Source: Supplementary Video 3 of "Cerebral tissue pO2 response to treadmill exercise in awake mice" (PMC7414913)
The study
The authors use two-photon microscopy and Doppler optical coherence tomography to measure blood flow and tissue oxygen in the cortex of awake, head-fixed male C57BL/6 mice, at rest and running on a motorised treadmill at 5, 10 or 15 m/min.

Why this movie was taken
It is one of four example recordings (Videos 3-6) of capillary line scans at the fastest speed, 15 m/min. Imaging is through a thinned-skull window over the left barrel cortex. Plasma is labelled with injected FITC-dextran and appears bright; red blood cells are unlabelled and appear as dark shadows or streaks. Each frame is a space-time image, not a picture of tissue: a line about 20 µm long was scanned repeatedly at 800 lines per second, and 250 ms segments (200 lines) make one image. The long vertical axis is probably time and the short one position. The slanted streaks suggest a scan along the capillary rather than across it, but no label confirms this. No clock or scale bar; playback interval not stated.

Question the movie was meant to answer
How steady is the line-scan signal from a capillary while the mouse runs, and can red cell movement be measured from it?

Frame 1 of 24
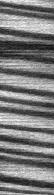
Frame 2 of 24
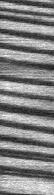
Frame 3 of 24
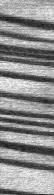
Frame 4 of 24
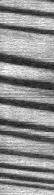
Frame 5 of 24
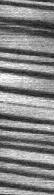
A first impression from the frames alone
Red cell speed in one capillary swings at roughly 10 Hz. Seen: successive streaks change slope together as groups. Slow phases are mostly 75-115 ms apart, and speed changes by about a third or more. Known: heart-related fluctuations in awake head-fixed mice run at 7-13 Hz (PMC6893036). Inference: arterial pulsation probably survives into this capillary during running. A pulse this deep would mean that upstream vessels damp little, so a short measurement of mean speed would depend on its phase. Footfall-driven pressure could give a similar rate. The swings are strong where banding is faint (frame 21), which argues against a pure motion artefact.

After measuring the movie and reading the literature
Capillary blood speed pulses about eleven times a second
In two of two along-capillary recordings from running mice, red blood cells sped up and slowed down together about 11 times a second, by roughly a fifth of their average speed; the heartbeat is the likely but untested cause, and such pulsing in brain capillaries is already known.

The tests that would settle cause could not be run: there is no ECG, paw record or rest movie. What follows establishes a rhythm in two capillaries, not its driver.

Red cells pass in single file, so neighbours should share a speed, and a change in plasma flow should tilt a whole group of streaks. That is seen. In 325 streaks of Video 3, neighbouring cells share speed, and the swing reverses after 30-60 ms and returns after 80-100 ms. A sinusoid near 11 Hz explains 55% of within-frame variance, against 16% when cell order is shuffled. The best common rate is 11.1 Hz, and the swing, measured on cells not used to set phase, is 0.24 of the mean. Video 5 repeats it: 10.9 Hz, swing 0.17. So 2 of 2 along-capillary movies agree, and 22 of 24 and 15 of 21 single frames fall within 9-13 Hz.

Some measurements go the other way. Spectra joined across frames barely exceed chance, and phase steps between frames do not agree with 11.1 Hz. The rate may vary, or frames may have gaps; a steady clock is not shown. Half-streak fits carry about 6% error.

Tissue motion is too small rather than absent. Video 4 does move near 10-12 Hz, but motion is about 2% of cell speed, and imposing it on constant flow yields 1.9% variation with no 11 Hz peak. This motion came from other recordings, across the vessel. Phases are random relative to frame start, against a scanner artefact.

The heart is the likely driver, at about 80% by inference: heart-related signals in head-fixed mice lie at 7-13 Hz. Stepping, about 14%, remains open; gait in Video 2 has no dominant line, and a harmonic could match. Weak upstream damping is not supported, since no upstream vessel was measured.

The source paper does not report it. Fig. 2 shows a strip and averages across capillaries, without a speed trace, and the supplement speaks only of minimal movement. The biology is known: line scans in anaesthetised mouse brain found heartbeat pulsation in all vessels including capillaries, and retina shows it too. What is left is a modest case, awake and running. A 250 ms segment spans nearly three cycles, so the paper's averages should be little biased (inference), whereas a reading from a few cells would depend on phase.

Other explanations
1) Footfall-driven pressure or flow, about 14%, not excluded. Video 2 gives no dominant gait line: peaks at 1.3, 0.9, 2.6, 2.0, 3.0 and 5.1 Hz assuming 30 frames/s, belt speed unstated. A harmonic near 10-11 Hz could match. 2) Tissue motion along the scan, about 3%. For it: in Video 4 displacement power at 10.2 Hz is 88% of its maximum and at 12.5 Hz 65%, with a joined-frame peak at 11.6 Hz, so motion is not absent near 11 Hz; Video 6 falls to 28% at 10.2 Hz. Video 5's row brightness also has a broad maximum at 12.5 Hz. Against it: size. Displacement is 1.4-2.1 µm per frame with RMS velocity of 0.027-0.043 mm/s, about 2% of cell speed; Video 4's motion added to constant-speed cells gives 1.9% apparent variation, against 15%, and no 11 Hz peak. Limit: motion was measured in other recordings and across, not along, the vessel. 3) Fitting noise or irregular cell spacing, under 1%: rejected by shuffled order and because half-streak errors of 6% are below the total variation of 12-15%. 4) Frame-locked scanner or export artefact, about 2%: phases are random relative to frame start, Rayleigh p=0.50 and 0.98.

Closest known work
Nearest, opened: PMC3383695, two-photon line scans in mouse brain: 'Flow remained pulsatile due to heartbeat in all measured vessels including capillaries and venules'. Same: phenomenon, vessel class, method. Differs: anaesthetised, not running. What is left as new is only the condition (awake, forced running) and a size for two capillaries. PMC6516827 (opened): pulsatile flow routinely observed in mouse retinal capillaries, heart rate checked by oximeter, eye motion excluded; anaesthetised. PMC9191662 (opened): cardiac pulsation in awake cortical arterioles, suppressed in venules; no awake capillary value in the passages read. PMC12822393 (opened): awake microvascular flow pulsatility of 12-18%, heart rate 8.1-10.6 Hz, by laser speckle; not single-cell speed. PMC6893036 (opened): heart-related fluctuations 7-13 Hz in head-fixed mice. PMC3330793 (cardiac- and respiration-dependent pulsatile flow in mouse cortex, title cited): could not be opened.

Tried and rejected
Joining frames into one trace: edge matching was weak (best with about 3.5 missing rows in Video 3, 5.5 in Video 5), and joined spectra barely passed the null, so frame-wise spectra carry the claim. Frame-to-frame phase steps: 9.9 Hz in Video 3 if contiguous, inconsistent in Video 5. Shadow-width spectrum: failed its own positive control. Row brightness as a motion proxy: broad, maxima near 5-8 Hz in both and also 12.5 Hz in Video 5; correlation with speed -0.12 and 0.16. An earlier statement that tissue motion has no power near 11 Hz was too strong for Video 4 and is withdrawn; the argument rests on size.

